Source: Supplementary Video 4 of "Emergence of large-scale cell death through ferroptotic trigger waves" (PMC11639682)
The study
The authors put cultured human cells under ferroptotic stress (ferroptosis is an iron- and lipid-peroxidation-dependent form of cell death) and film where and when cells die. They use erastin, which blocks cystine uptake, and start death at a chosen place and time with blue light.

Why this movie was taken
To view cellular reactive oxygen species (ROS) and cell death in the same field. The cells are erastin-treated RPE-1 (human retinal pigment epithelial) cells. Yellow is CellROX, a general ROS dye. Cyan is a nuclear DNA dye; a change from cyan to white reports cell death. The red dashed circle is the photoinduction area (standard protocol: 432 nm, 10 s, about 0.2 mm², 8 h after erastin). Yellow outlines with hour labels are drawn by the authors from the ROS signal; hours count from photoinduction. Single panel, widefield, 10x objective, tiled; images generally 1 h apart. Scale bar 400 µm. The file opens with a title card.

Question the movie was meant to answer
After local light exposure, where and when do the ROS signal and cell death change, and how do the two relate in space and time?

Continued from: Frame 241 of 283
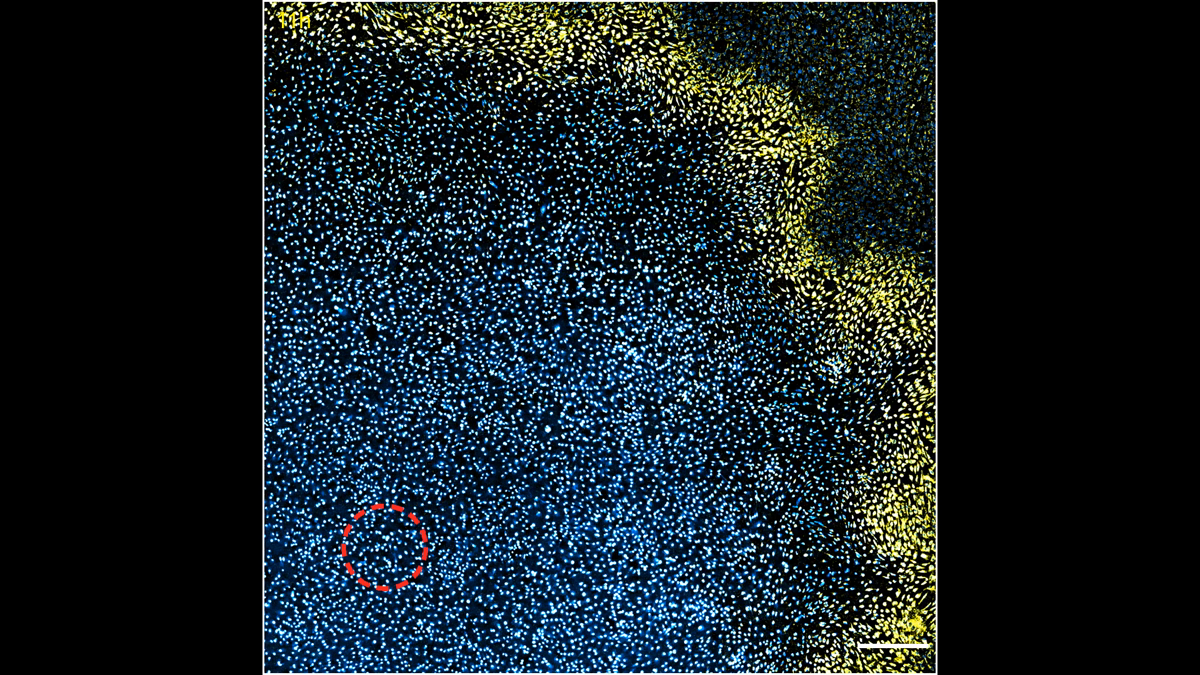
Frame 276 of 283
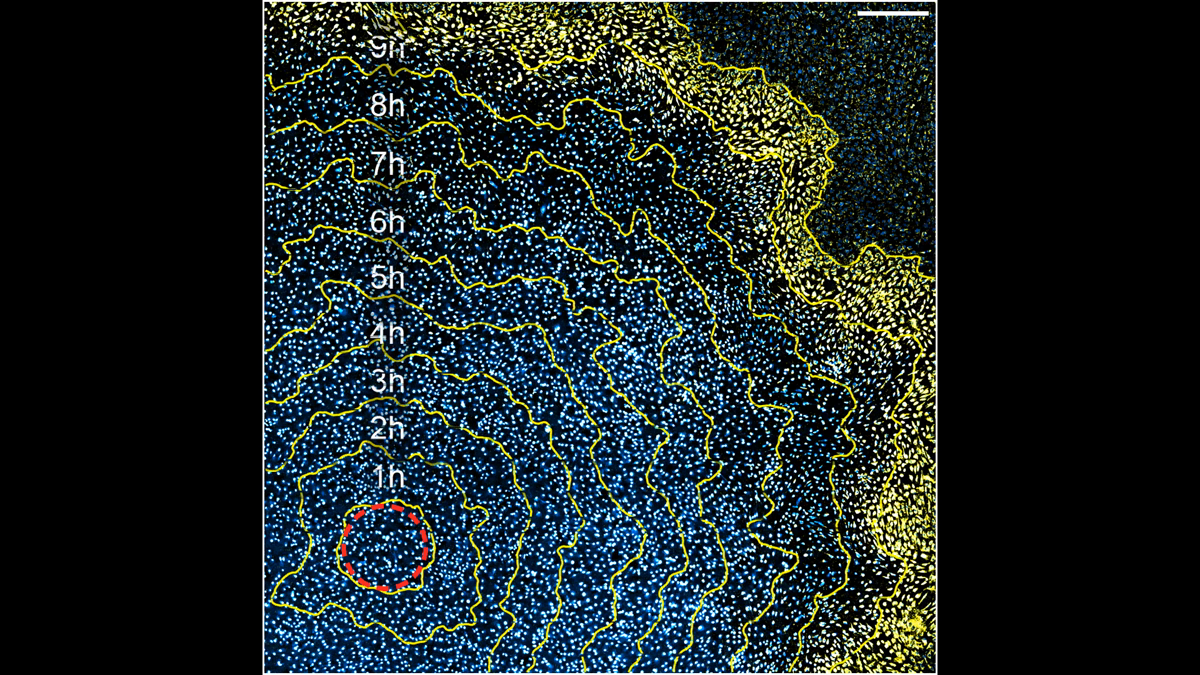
The RPE-1 cells have not changed: this is still 11 h, now with the authors' outlines of the CellROX edge at successive hours. Those outlines give the strongest speed test so far. Straight up from the photoinduction area, the 1-9 h fronts are spaced about 250-350 µm apart, averaging roughly 5 µm/min, with no narrowing as distance grows; averaged over all directions the spacing even widens slightly after 6 h. A diffusive signal scaled to the 2 h front (about 0.6 mm) would have reached only about 1.3 mm by 9 h; oxidation reached about 2.7 mm. This supports a trigger wave, probably sustained by each cell's own lipid peroxidation, although the molecule linking neighbours remains unidentified.

The outlines are nested and keep changing shape, so recruitment is contiguous but locally uneven. They also date the cells: most of those inside the 9 h line, oxidized at least 2 h ago, have lost strong CellROX and have compact white or bluish nuclei, while some just outside it retain CellROX around nuclei that are already bright. CellROX is thus mostly spent within 1-2 h, whereas DNA staining starts to rise before that and is strongest in cells recruited 3-5 h or more ago.

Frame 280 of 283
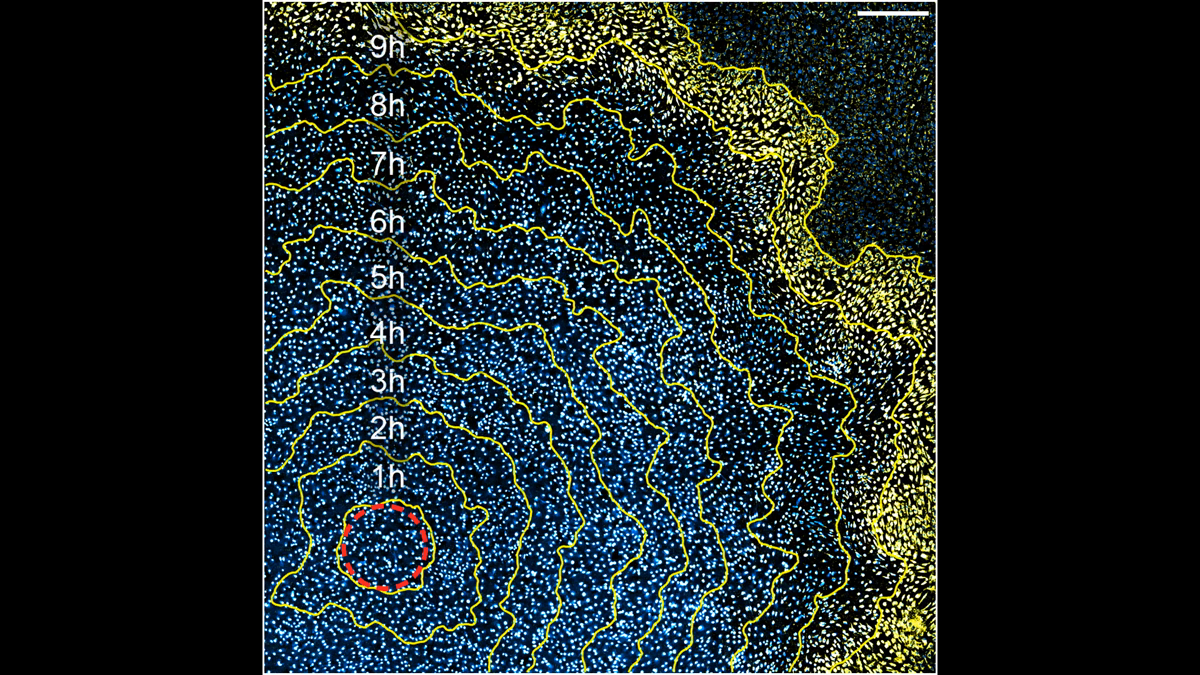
The RPE-1 cells have not changed: this is still the 11 h image, with the 10 h outline now easier to follow, so it adds no new recruitment or death.

The outlines do allow a second speed check. To the right of the photoinduction area, the 1-9 h CellROX fronts span about 2.3 mm, or roughly 4.8 µm/min, close to the upward value and again without narrowing. Similar speeds in two directions suggest a property of the erastin-primed sheet itself, rather than a fast track or medium flow. The dead core shows no second CellROX rise, as expected if each cell fires once and then dies.

The movie cannot show which molecule links neighbours, or prove that ROS is required for spread; blocking lipid peroxidation, iron or ROS production ahead of the front would test that.

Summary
Erastin starves RPE-1 cells of cystine, and so presumably of the glutathione that GPX4 uses to detoxify lipid peroxides. The sheet stays alive but poised to fail. At 0 h nuclei are dim; CellROX is blank under that display, so baseline oxidation cannot be judged. By 1 h the photoinduced cells are strongly oxidized, with a sharp boundary at or just past the lit area. From 1 to 11 h oxidation passes contiguously through unlit neighbours at about 5 µm/min, reaching roughly 3.5 mm from the centre without slowing or dimming; the hourly advance even grows slightly after 6 h. This fits each cell amplifying its own oxidation, probably by iron-driven lipid peroxidation, then pushing the next past threshold.

Strong oxidation travels as a band, brightest in its outer 200 µm or so and usually gone by about 400 µm, so each cell holds it for roughly 1-1.5 h. Nuclei start to brighten inside that band, roughly 15-35 minutes behind its edge, and are brightest about 3-5 h after recruitment. Behind lies a growing dead core that shows no second rise. At 11 h, only cells in the far corner remain unrecruited, without mass death.

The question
The movie answers clearly where and when: CellROX rises first in the lit area (frame 132, 1 h), then spreads outward, with death following over the same ground (frames 143-241). The outlines (frames 276 and 280) show spacing that never narrows up to 9 h, favouring a trigger wave over diffusion from the lit patch.

It answers the ROS-death relation partly. Oxidation leads at the outer rim, but the DNA-dye rise overlaps it and then continues for hours, so there is no single lag; CellROX overlap also whitens nuclei and blurs its start. The movie shows order, not cause: it cannot prove that ROS drives the spread, identify the signal between cells, or, without inhibitors, confirm ferroptosis. The authors' companion movies help: spread slows after the iron chelator DFO, and the CellROX front crosses cell-free gaps of 35 and 118 µm but not 156 or 224 µm, so the signal can act over a short distance without contact. In optogenetically triggered HeLa cells, by contrast, spread needed cell contact [PMC11947162].

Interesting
1. Dying cells lose CellROX before DNA staining peaks: compact bluish nuclei whiten over later hours, and a diffuse haze follows. The nuclear-dye-only companion movie shows a steady rise over about three hours, so the bluish stage is probably unmasked, half-finished staining. Membranes may leak gradually, as expected from the nanometre-scale pores reported before bursting in other ferroptotic cells [PMC8167089], with late DNA release. Fairly sure of the order, unsure of the cause, since focus could contribute. Test: minute-scale confocal imaging with membrane-impermeant dyes of several sizes.

2. The front is lobed, and most leads and lags are temporary: the 6 h notch nearly filled by 8 h, though the 10 h recess persisted at 11 h. Patchy susceptibility or coupling, plus recruitment from the flanks, could explain this. Sure of the pattern, unsure of the cause. Test: map density, alignment, iron and glutathione beforehand, then compare local speeds.

3. The mean outward advance grows from about 290 µm an hour before 6 h to about 350 µm by 10 h. Deepening erastin stress or a flatter front could raise speed; in a companion movie, higher erastin doses spread farther. By contrast, weak baseline CellROX is about 70% higher upward than rightward at 8 h, yet the wave is less than 10% farther that way. Low confidence, because lobes and inexact hourly intervals inflate the gain and illumination may be uneven. Test: start waves at different times after erastin, with calibrated lipid-peroxidation and iron probes.

